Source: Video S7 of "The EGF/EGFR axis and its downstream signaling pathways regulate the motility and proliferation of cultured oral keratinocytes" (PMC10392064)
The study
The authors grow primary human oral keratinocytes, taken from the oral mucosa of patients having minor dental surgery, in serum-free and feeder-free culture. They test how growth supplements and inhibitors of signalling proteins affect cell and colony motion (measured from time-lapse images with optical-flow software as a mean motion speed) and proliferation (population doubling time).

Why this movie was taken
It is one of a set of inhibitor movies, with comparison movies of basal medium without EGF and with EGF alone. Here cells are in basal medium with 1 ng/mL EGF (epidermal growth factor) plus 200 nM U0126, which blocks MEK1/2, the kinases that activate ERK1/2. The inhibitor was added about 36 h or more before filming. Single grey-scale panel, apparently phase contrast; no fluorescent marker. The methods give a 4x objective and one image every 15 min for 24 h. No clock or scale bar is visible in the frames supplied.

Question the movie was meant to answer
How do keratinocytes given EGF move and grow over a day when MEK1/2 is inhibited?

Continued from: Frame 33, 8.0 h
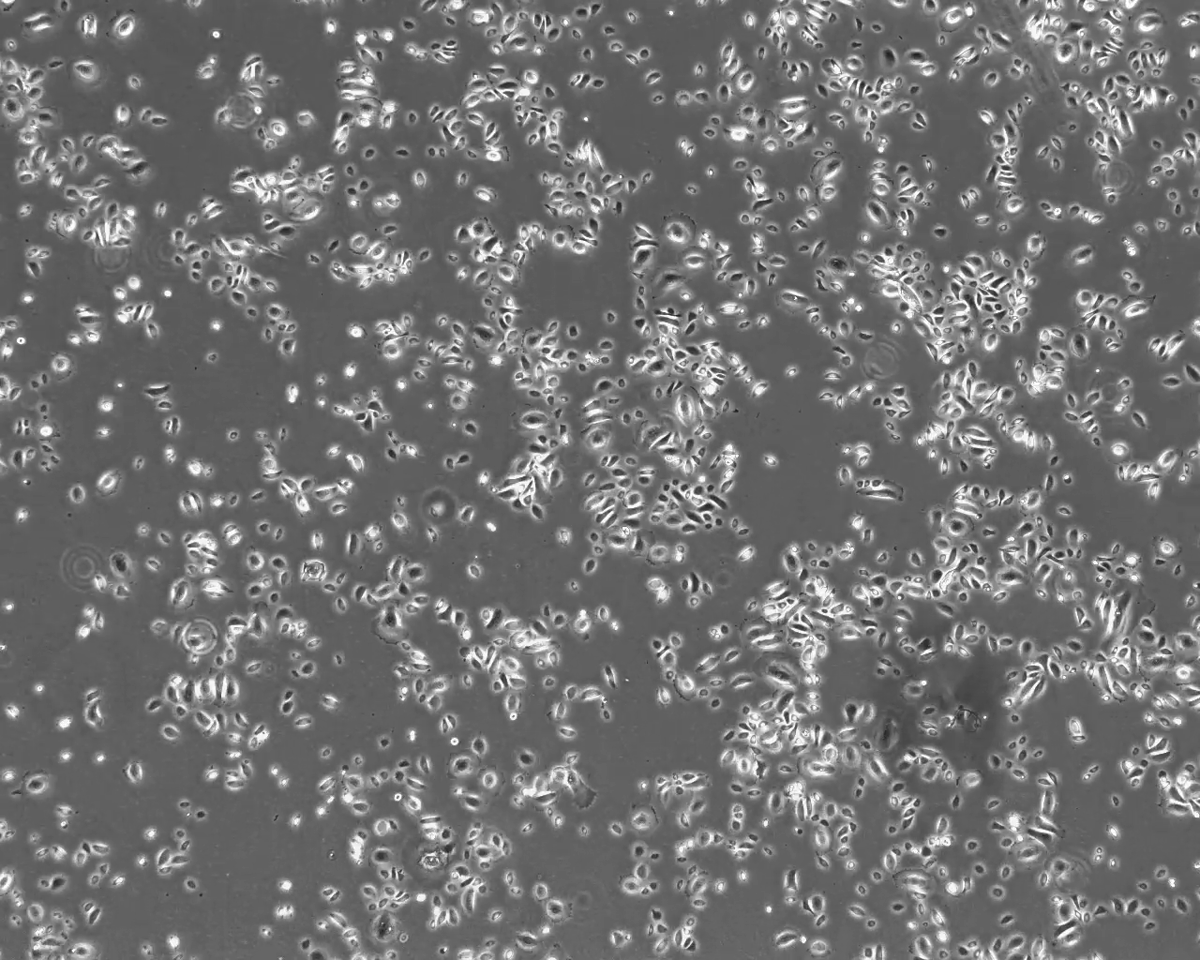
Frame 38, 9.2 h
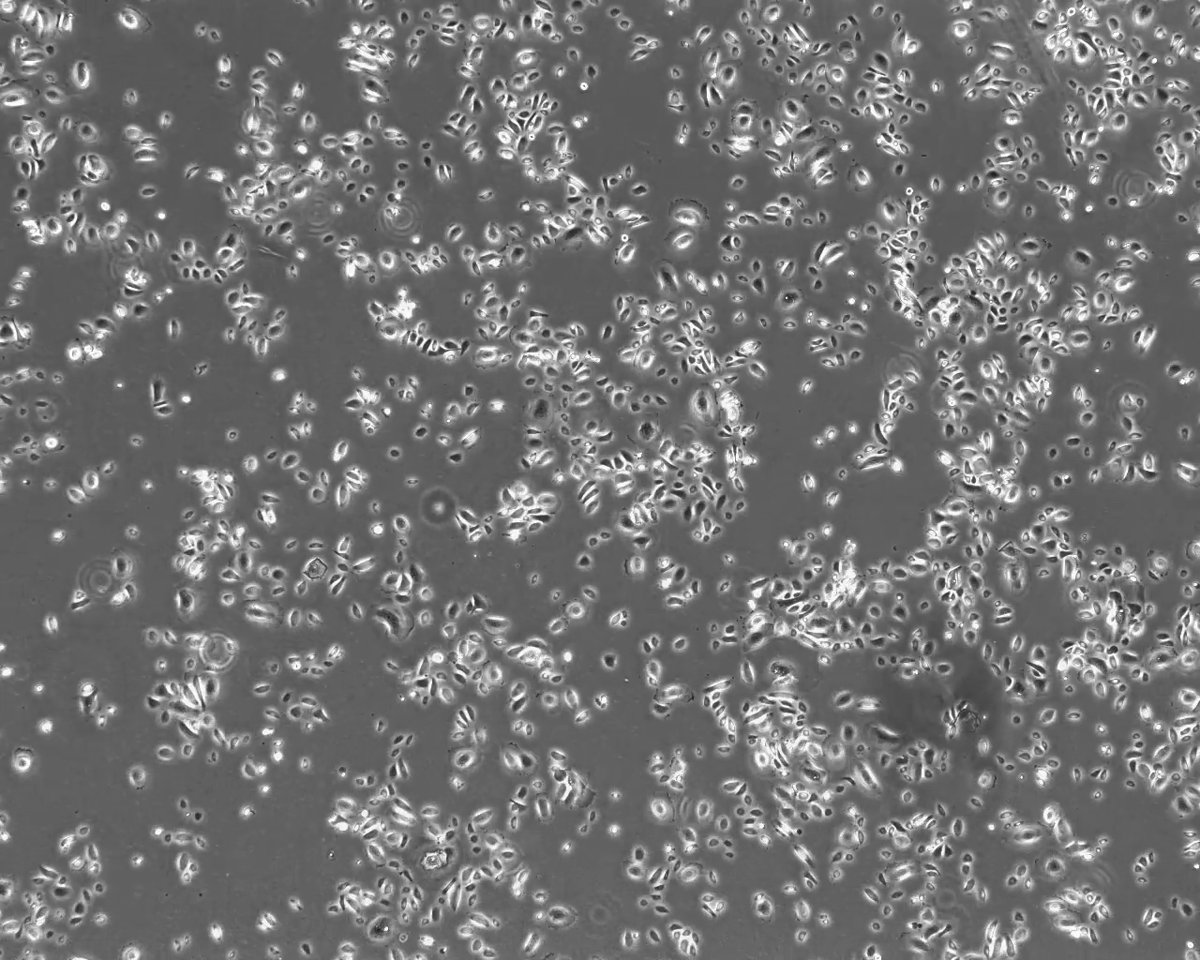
Keratinocyte contacts remain short-lived, now breaking apart some groups while linking others. The thick column beside the dark smudge splits at about 8.8 h into upper and lower groups separated by a cell-poor gap. On the left, scattered cells form a curved chain that reaches the central group. Within that group, a compact knot packs tightly by about 8.2–8.5 h and loosens by 8.8 h, so even close packing does not commit these cells to a stable colony.

In the clearing, small cells collect above the slow, stretched pair and form a file reaching it by 9.2 h. The pair probably slows or steers arriving cells through contact. A large cell in the central group creeps only about one small-cell length toward the clearing as smaller cells pass, and another above it holds a broad, crescent-shaped lamella with little advance. Extensive lamella formation is therefore still possible under the inhibitor, but does not guarantee travel; strong adhesion may restrain it.

Above the clearing a cell rounds up at 8.8 h and sits as a bright ring to 9.2 h, as cells here do when they enter mitosis. Cell number is about a fifth above that at 1.5 h, so the population is growing while it reshuffles.

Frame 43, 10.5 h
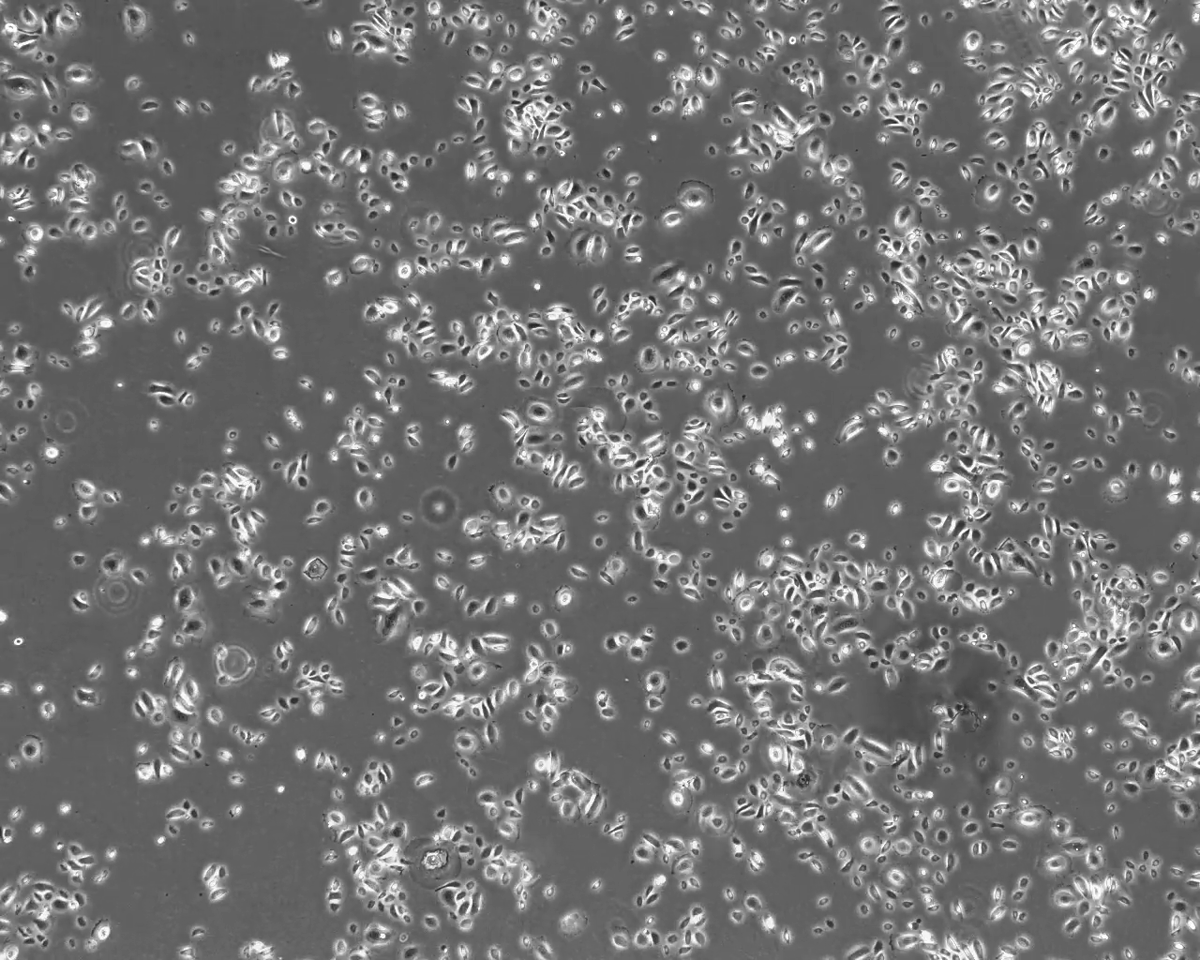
The keratinocytes keep crawling without obvious slowing, and the central group now sheds cells into open substrate. Small, bright cells packed along its flank facing the clearing pull outward past a large neighbour by about 10.0 h. By 10.5 h they form a loose cluster with a few scattered cells ahead of it, while the large cell creeps after them by only about one small-cell length. Outward movement therefore depends on which cells leave, and the sheet does not advance as a unit. The large cell's broader adhesion may slow it, whereas weak cell–cell contacts probably let its neighbours detach.

The dense group below the clearing opens into a wider patch with more gaps, and the compact cluster on the opposite side of the central group flattens into a short file of aligned cells. Both changes fit temporary crowding followed by dispersal.

Above the clearing, the cell that rounded up at 8.8 h becomes a doublet at 9.5 h and leaves two small daughters lying flank to flank by 10.0 h. Some side-by-side pairs are thus sisters, not cells that met while crawling. Cell number is now about a quarter above that at 1.5 h, so division contributes alongside redistribution.

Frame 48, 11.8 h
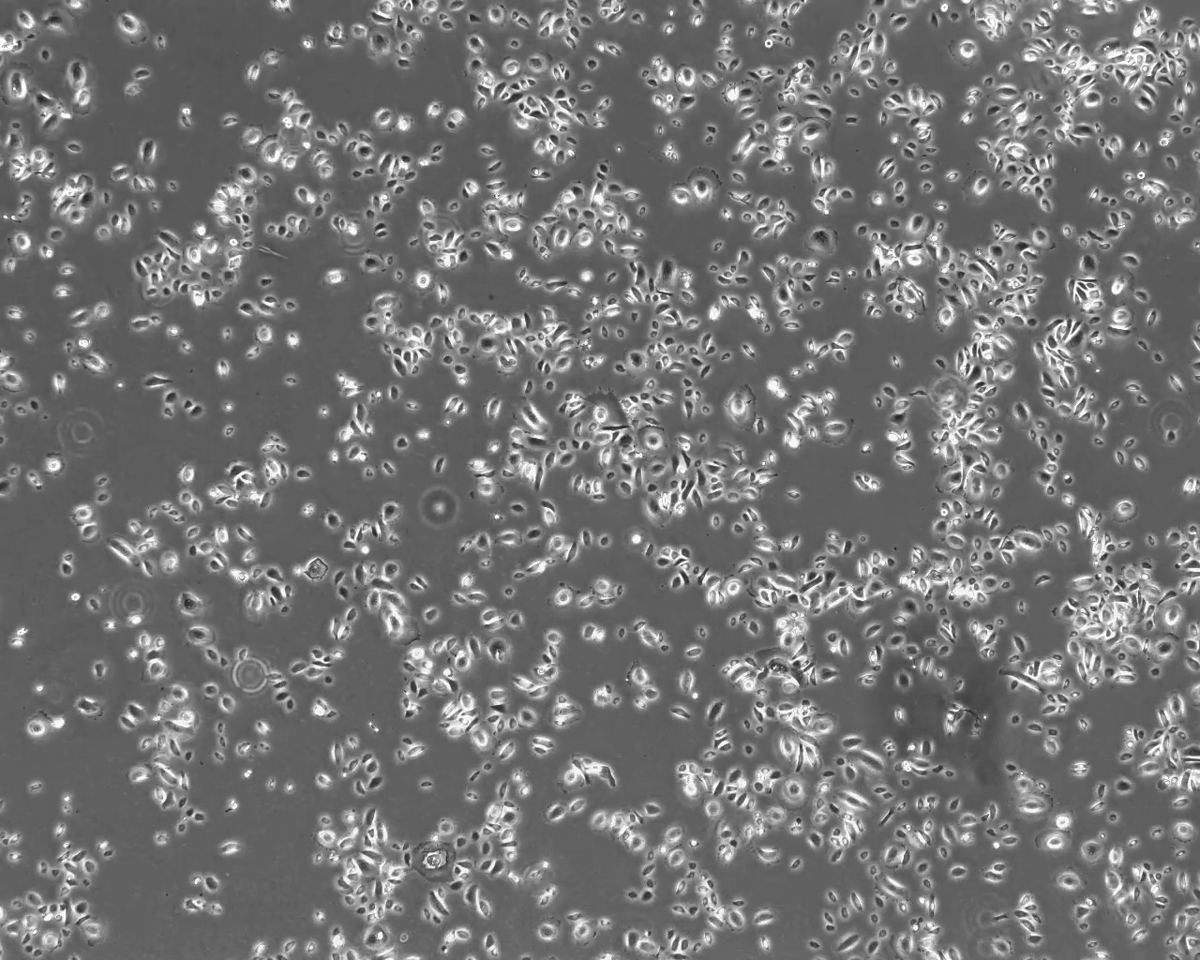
The keratinocytes keep crawling without obvious slowing, and the cells shed from the central group now travel some distance before separating. They move off as a bright cluster, pack into a compact, partly aligned patch by about 11.2 h, then spread into a loose group by 11.8 h, leaving a clear gap behind them. Brief cohesion probably reflects weak adhesion or mutual steering. Their large former neighbour follows slowly, creeping just over one small-cell length in the same direction with its broad lamella spread toward the clearing. It is polarised and advancing, not fixed.

Across the clearing, the broad band resolves into a narrow column, with a second column separating beyond it. Below, the dense patch thins into a file that links loosely with the central group, while the short file of aligned cells on that group's other side disperses into singles. Cells thus line the clearing without filling it.

In the upper left of the field, a rounded cell at 10.5–10.8 h divides and leaves a pair by 11.8 h. Cell number is now nearly a third above that at 1.5 h, so the population grows steadily although no colony forms.

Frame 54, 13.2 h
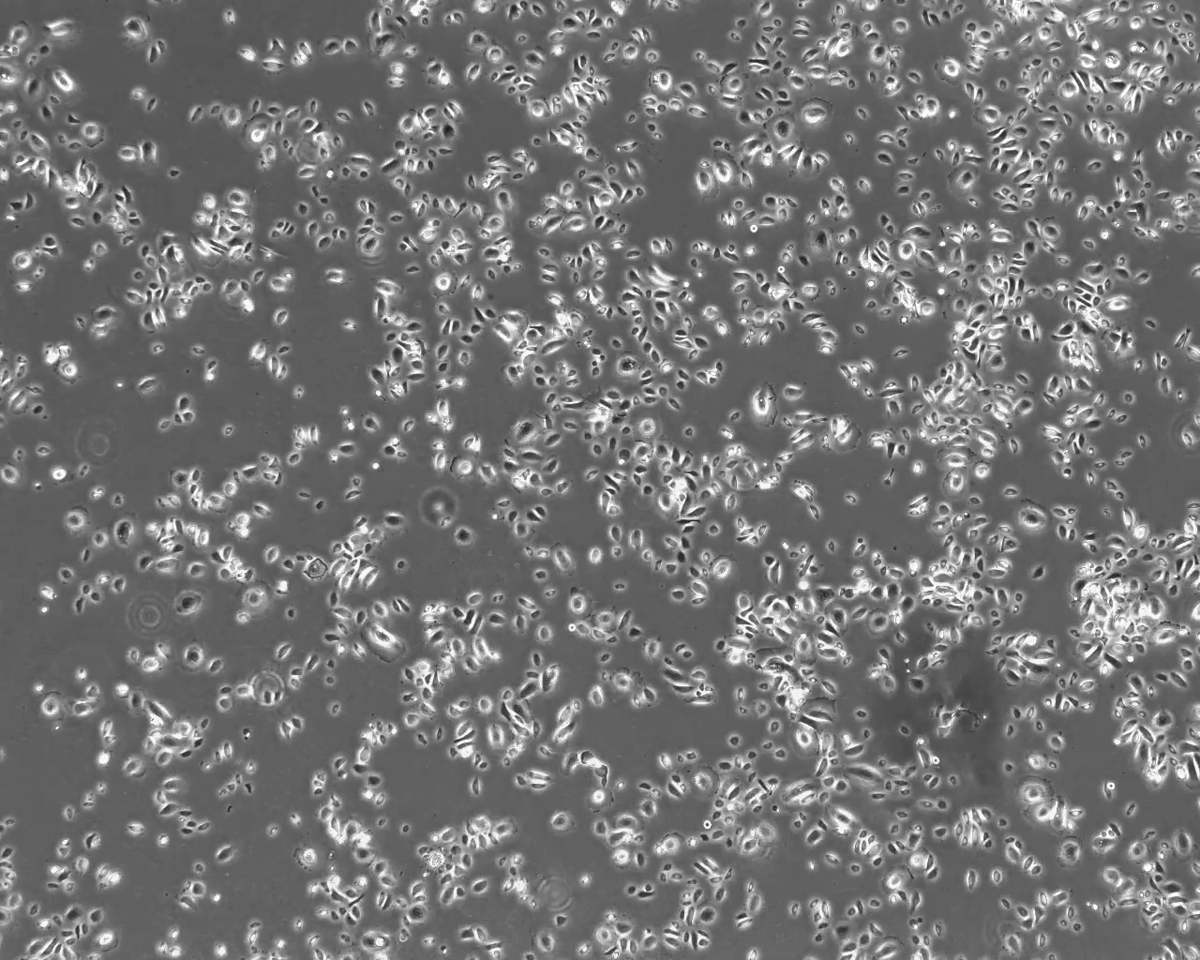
The keratinocytes keep crawling without obvious slowing, and brief cohesion again fails to hold the cells that leave the central group. By 12.8 h a short file extends from its flank into the clearing, then breaks up, stranding a small cluster there by 13.2 h. The earlier shed cells linger nearby instead of dispersing farther. Their large former neighbour creeps a further one to one and a half small-cell lengths into the clearing, keeping its direction, so it is slow but persistently polarised. Below, the file linking the two groups loosens into a broader patch, and the narrow column across the clearing widens.

Two gatherings last longer. Near the field's edge, a dense cluster persists throughout while its outline and members shift. Beside the smudge, cells line up against long, narrow neighbours in a fan, then pack more closely. Such cells may act as local barriers or guides, although crowding alone could explain the dense cluster.

To the left of the central group, a cell rounds up at 12.5 h and is a doublet by 13.2 h. Cell number is now more than a third above that at 1.5 h, with the crowded half of the field gaining most, so part of the filling-in is proliferation.

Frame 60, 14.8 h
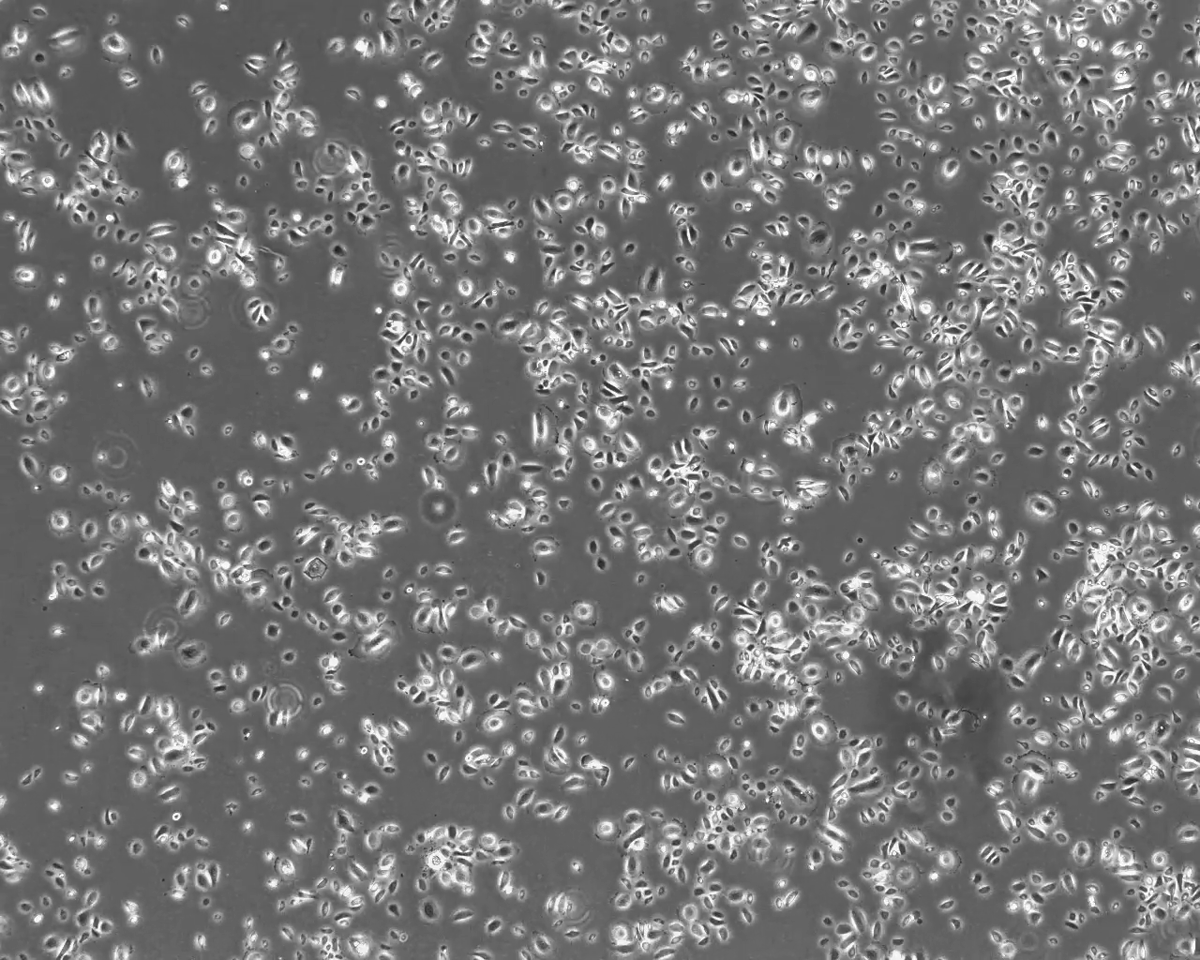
The keratinocytes keep crawling without obvious slowing, and this time the column across the clearing sends cells inward. Its lower end thins, exposing a few broad, flat cells. From about 14.0 h, small cells line up side by side in an oblique file toward the large cell in the clearing, and the file still holds at 14.8 h. Following or contact steering probably shapes it, since the rest of the column does not advance with it.

That large cell creeps sideways to its long axis, slowly but in a consistent direction, as small bright cells gather beside it. Its limitation is therefore probably speed, perhaps from broader adhesion, and not an inability to polarise. Another flat cell, with a wide lamella, moves far less.

Beside the smudge, the fan tightens into a compact knot by about 14.0 h that persists, while the dense cluster near the field's edge spreads wider. Local crowding can thus outlast an hour without becoming a tight sheet. Near that edge, beyond the smudge, a rounded cell becomes a doublet at 13.5 h and two separate cells at 13.8 h, and cell number is now about 40% above that at 1.5 h.

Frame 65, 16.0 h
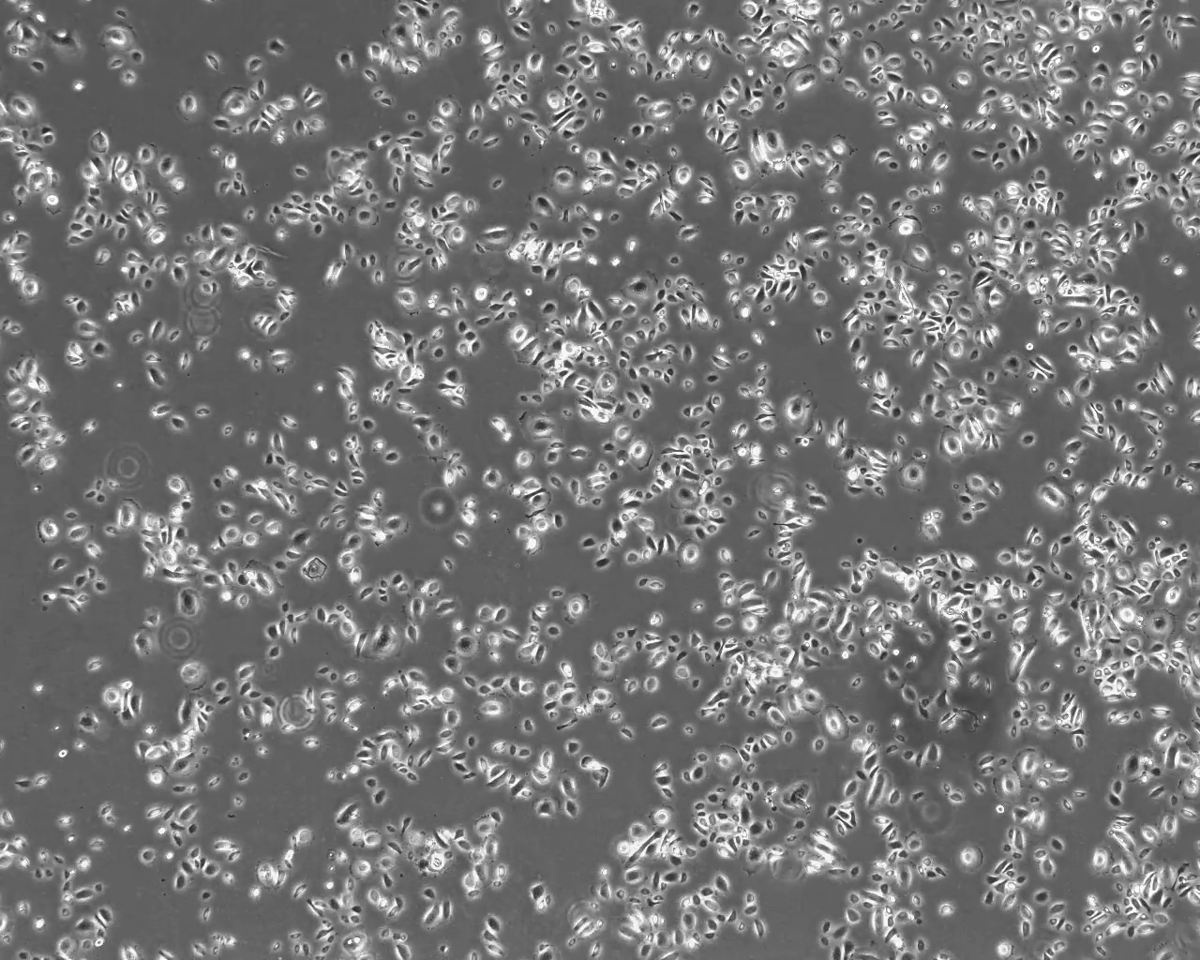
The keratinocytes keep crawling without obvious slowing, and a file can break from its source and still hold together. The oblique file that entered the clearing detaches by about 15.2 h, then gathers into a compact, partly aligned cluster that persists to 16.0 h while the column behind stays back. Mutual steering or weak adhesion probably holds this group. Nearby, another small cluster strings out toward the lower group, forming a narrow bridge by 15.8–16.0 h, so cells now cross a gap they had mostly skirted.

The large cell in the clearing keeps creeping sideways throughout, by about one small-cell length, and keeps its lamella on the leading side even as its body looks rounder and its small bright neighbours leave. Its polarity therefore persists through a change in outline and in company.

The knot beside the smudge loosens, and the dense cluster near the field's edge opens and extends a column toward open substrate. Even crowding that lasted over an hour is reversible. To the left of the central group, a cell rounded at 14.8–15.0 h splits at 15.2 h into two daughters that have separated by 15.5 h. Cell number is now nearly half as high again as at 1.5 h.

